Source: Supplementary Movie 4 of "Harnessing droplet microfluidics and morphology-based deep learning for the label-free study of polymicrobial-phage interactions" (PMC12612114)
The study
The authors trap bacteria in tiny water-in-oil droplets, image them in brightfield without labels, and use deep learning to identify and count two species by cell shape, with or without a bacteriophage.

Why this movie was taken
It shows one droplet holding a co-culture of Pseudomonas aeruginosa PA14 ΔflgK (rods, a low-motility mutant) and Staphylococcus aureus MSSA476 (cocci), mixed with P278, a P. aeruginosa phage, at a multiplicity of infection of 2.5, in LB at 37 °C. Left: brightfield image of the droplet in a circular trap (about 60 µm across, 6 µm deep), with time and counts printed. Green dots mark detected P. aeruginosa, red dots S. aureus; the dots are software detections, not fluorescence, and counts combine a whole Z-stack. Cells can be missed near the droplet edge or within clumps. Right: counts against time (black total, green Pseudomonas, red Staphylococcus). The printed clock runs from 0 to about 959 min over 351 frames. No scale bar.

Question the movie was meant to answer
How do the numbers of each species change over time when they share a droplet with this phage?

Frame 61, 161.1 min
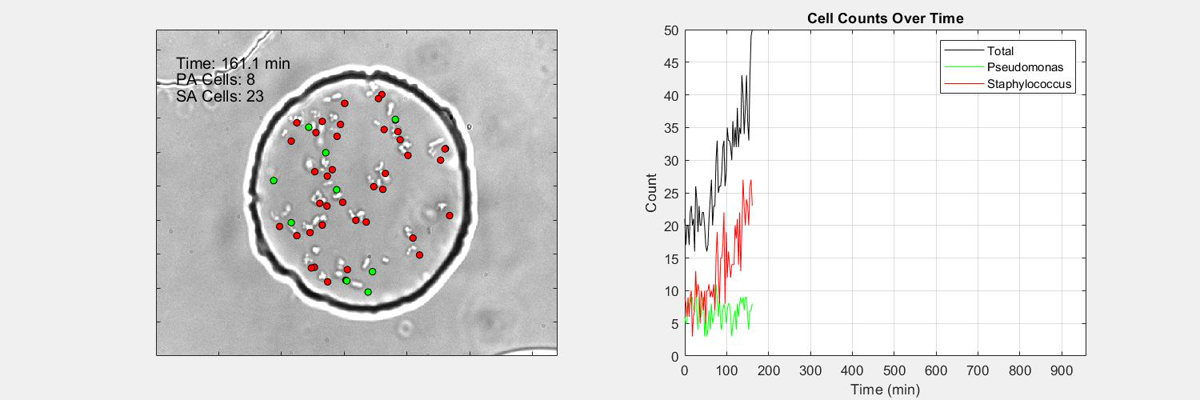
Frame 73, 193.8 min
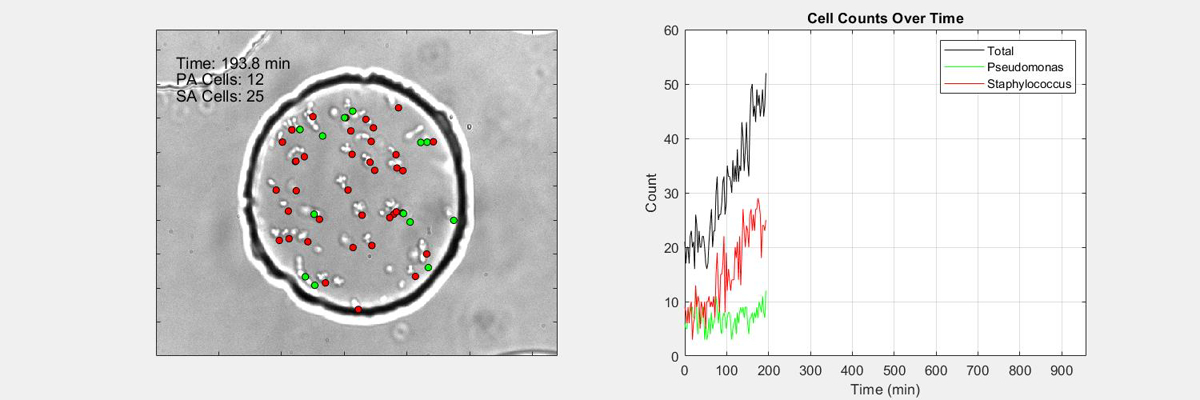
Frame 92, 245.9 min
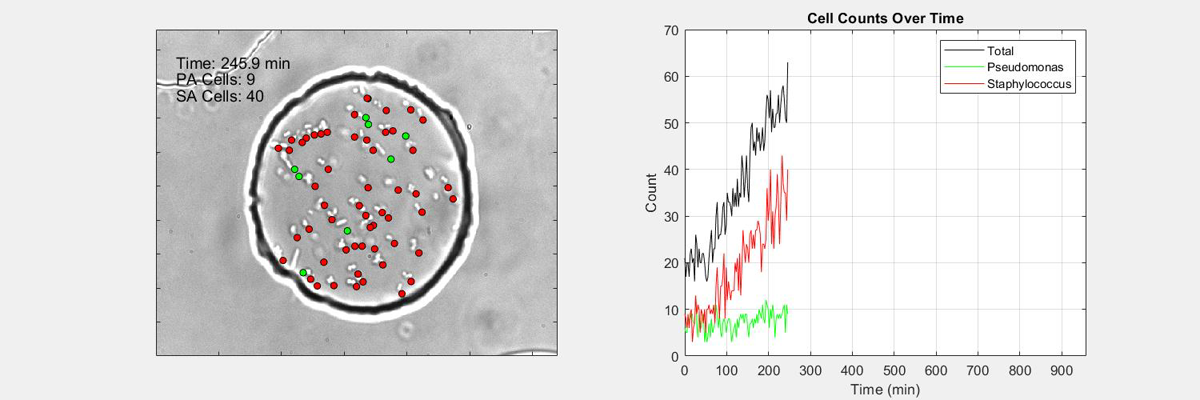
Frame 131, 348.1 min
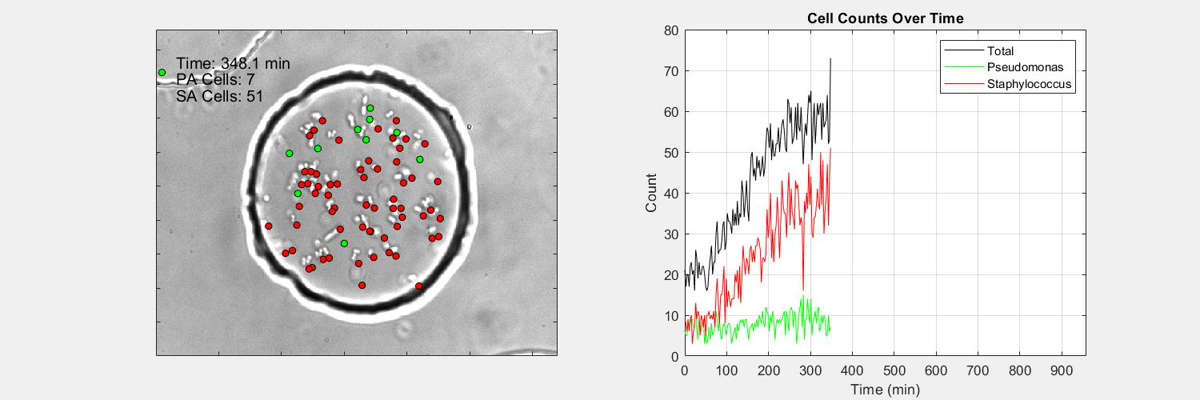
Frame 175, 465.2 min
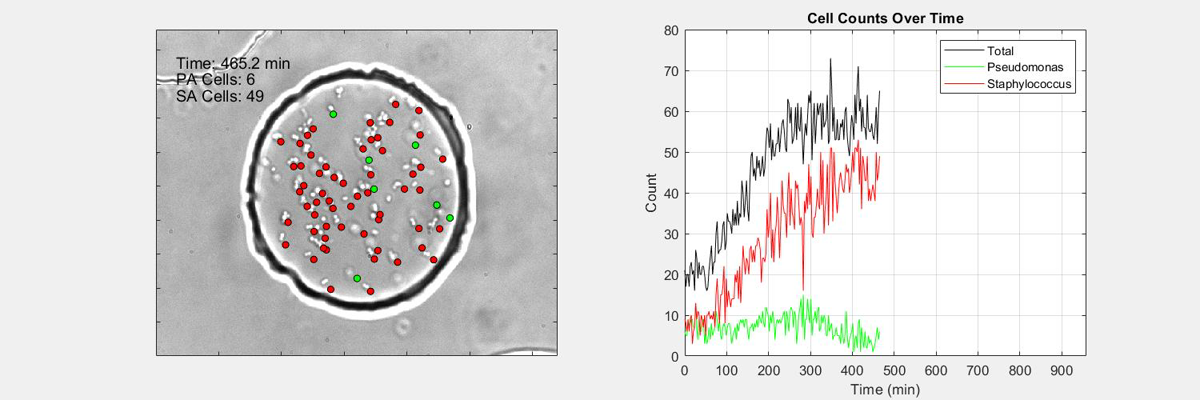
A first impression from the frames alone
Rod loss coincides with a coccal gain while the total stays level, so some rods may have shortened and been relabelled rather than lysed. Seen: the total reaches about 50–65 by roughly 250 min and then holds. The P. aeruginosa count drifts from about 10 to 2–6 only after about 320 min. Over the same period the S. aureus count creeps up from about 35–40 to about 45, and the total shows no lasting step down. The rod decline therefore begins after the community stops growing. Known: many Gram-negative rods shorten when starved. Inference: lysis of several rods should lower the total unless new cocci replace them. Reductive division, or rounding of damaged rods, would move bodies from one class to the other and leave the total unchanged. The flicker of about ±7 in the total could hide a true loss of about 5 rods, so this is a serious alternative to lysis and not a replacement for it.

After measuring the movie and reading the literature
Rods decline; relabelling as cocci not shown
In one droplet holding rods, cocci and a rod-killing virus, the rod count falls while the total stays level; the one long rod that could be recognised kept its length and then disappeared, and two sister droplets lose rods without gaining cocci, so renaming of shortened rods is not supported, but the fate of the shorter rods could not be followed.

What cannot be settled comes first. The movie gives no continuous track of any rod, no visible burst, no label independent of shape, and no phage-free droplet at stationary phase. The cause of the rod decline is therefore inferred.

The counts themselves are confirmed. In this one droplet Pseudomonas falls from 9.7 to 4.1 between 250-320 and 400-470 min, S. aureus rises from 35.9 to 45.1, and the plotted total does not change, 57.2 to 58.7.

The step from a level total to relabelled rods is weak. The plotted total is not the sum of the two species; it runs 8-12 cells above it. It therefore does not show that bodies were conserved. The coccal gain also exceeds the rod loss.

Two measurements speak against shortening. One distinctive long rod measures 20.9±1.9 px over 270-375 min without a significant trend. Long bars are then found in 0 of 82 frames from 376 to 600 min, against 26-50 % of frames per bin before. By eye the rod is present in frame 141 and absent from 142. And of four sister-series droplets with a clear late rod fall, two (Drops 6 and 8) show no matching coccal gain, one a partial gain, and only the droplet that appears to be this movie a full one. In Movie 3, with phage and no cocci, rods and total fall together to a nearly empty droplet.

Several measurements limit this. The long rod is one of about ten rods and disappears after most of the decline, so it stands for about one of 5.6 lost. The detector catches it in only 16 of 41 frames. Bars of 11 px or more fall gradually, which loss and shortening would both give. The shorter rods could not be followed beneath the dots.

Rounding of phage-damaged rods also survives. The authors report it for P278 in monoculture and state that their model could not tell round rods from MSSA476 in co-culture. E. coli infected with T7 or T4 rounds before bursting as well. Some red dots here could be dying rods; that is neither shown nor excluded.

Verdict: counts confirmed; starvation shortening not supported. Loss of rods, most likely by lysis, with continued coccal increase is the best account (about 60 %); rounding as the main cause in this droplet about 25 %. The counts are plotted in the paper and the shape confusion is stated in its supplement, so little is new. Raw Z-stacks with fluorescent Pseudomonas would decide.

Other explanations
1. Phage-damaged rods that round up and are counted as cocci, as the main cause in this droplet (about 25 %). For: the authors see P278 turn rods round in 6 of 6 monoculture droplets plotted, in numbers approaching those lost, for the 70-100 min shown, and state the model could not tell these from MSSA476 in co-culture; the SA rise overlaps the PA fall. Against: no matching gain in Drops 6 and 8; Movie 3 ends nearly empty. Not testable here, as dots hide short bodies.
2. Starvation shortening or reductive division (about 8 %). For: decline begins after the Total levels off; bars >=11 px decline gradually; the length slope is slightly negative. Against: the one long rod did not shorten significantly and left no 15-19 px bars after 376 min. Untested for the shorter rods, which are most of the PA.
3. Detection loss (focus, clumps, edge; about 7 %). For: Total exceeds PA+SA by 8-12. Against: long bars are gone from the image itself, not only from the dots.
Late residual PA of about 4 may be mis-called coccal pairs: many late green dots sit by short bodies; not measured.

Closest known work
Nearest: PMC12612114 (source, opened). Same phage, strains and droplets; reports rounding and the round-rod/coccus confusion. Left over: whether that confusion inflates the coccal counts in this droplet, untested there and here.
PMC8289217 (opened): 90 % of T7 and 20 % of T4 lysis events in E. coli pass through a sphere; cites the same for P. aeruginosa explosive lysis. Different host, no second species or classifier.
PMC10865782 (opened): lambda lysis leaves low-contrast rod ghosts; spheres persist without spanins.
PMC10703435 (opened at passages): bacteria and phage in droplets by fluorescence; no shape analysis in the passages returned.
PMC10896071 (abstract only): stationary-phase P. aeruginosa lyse explosively and change shape under levofloxacin, a drug.
Searches returned no paper on starved rods sorted as cocci in a mixed droplet.

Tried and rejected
Two rod segmentations failed: no objects, then few; a check's 27 px lengths in the first 50 min come from a mis-fitted ring and were discarded. In the line-opening detector the per-frame ring fit failed in 349 of 351 frames, so the interior was defined by the median of the two that passed; a few edge hits follow from this. The SA-gap correlation (rho -0.75) is partly built in, because the gap contains -SA, and is not used. First digit reading ran out of memory.

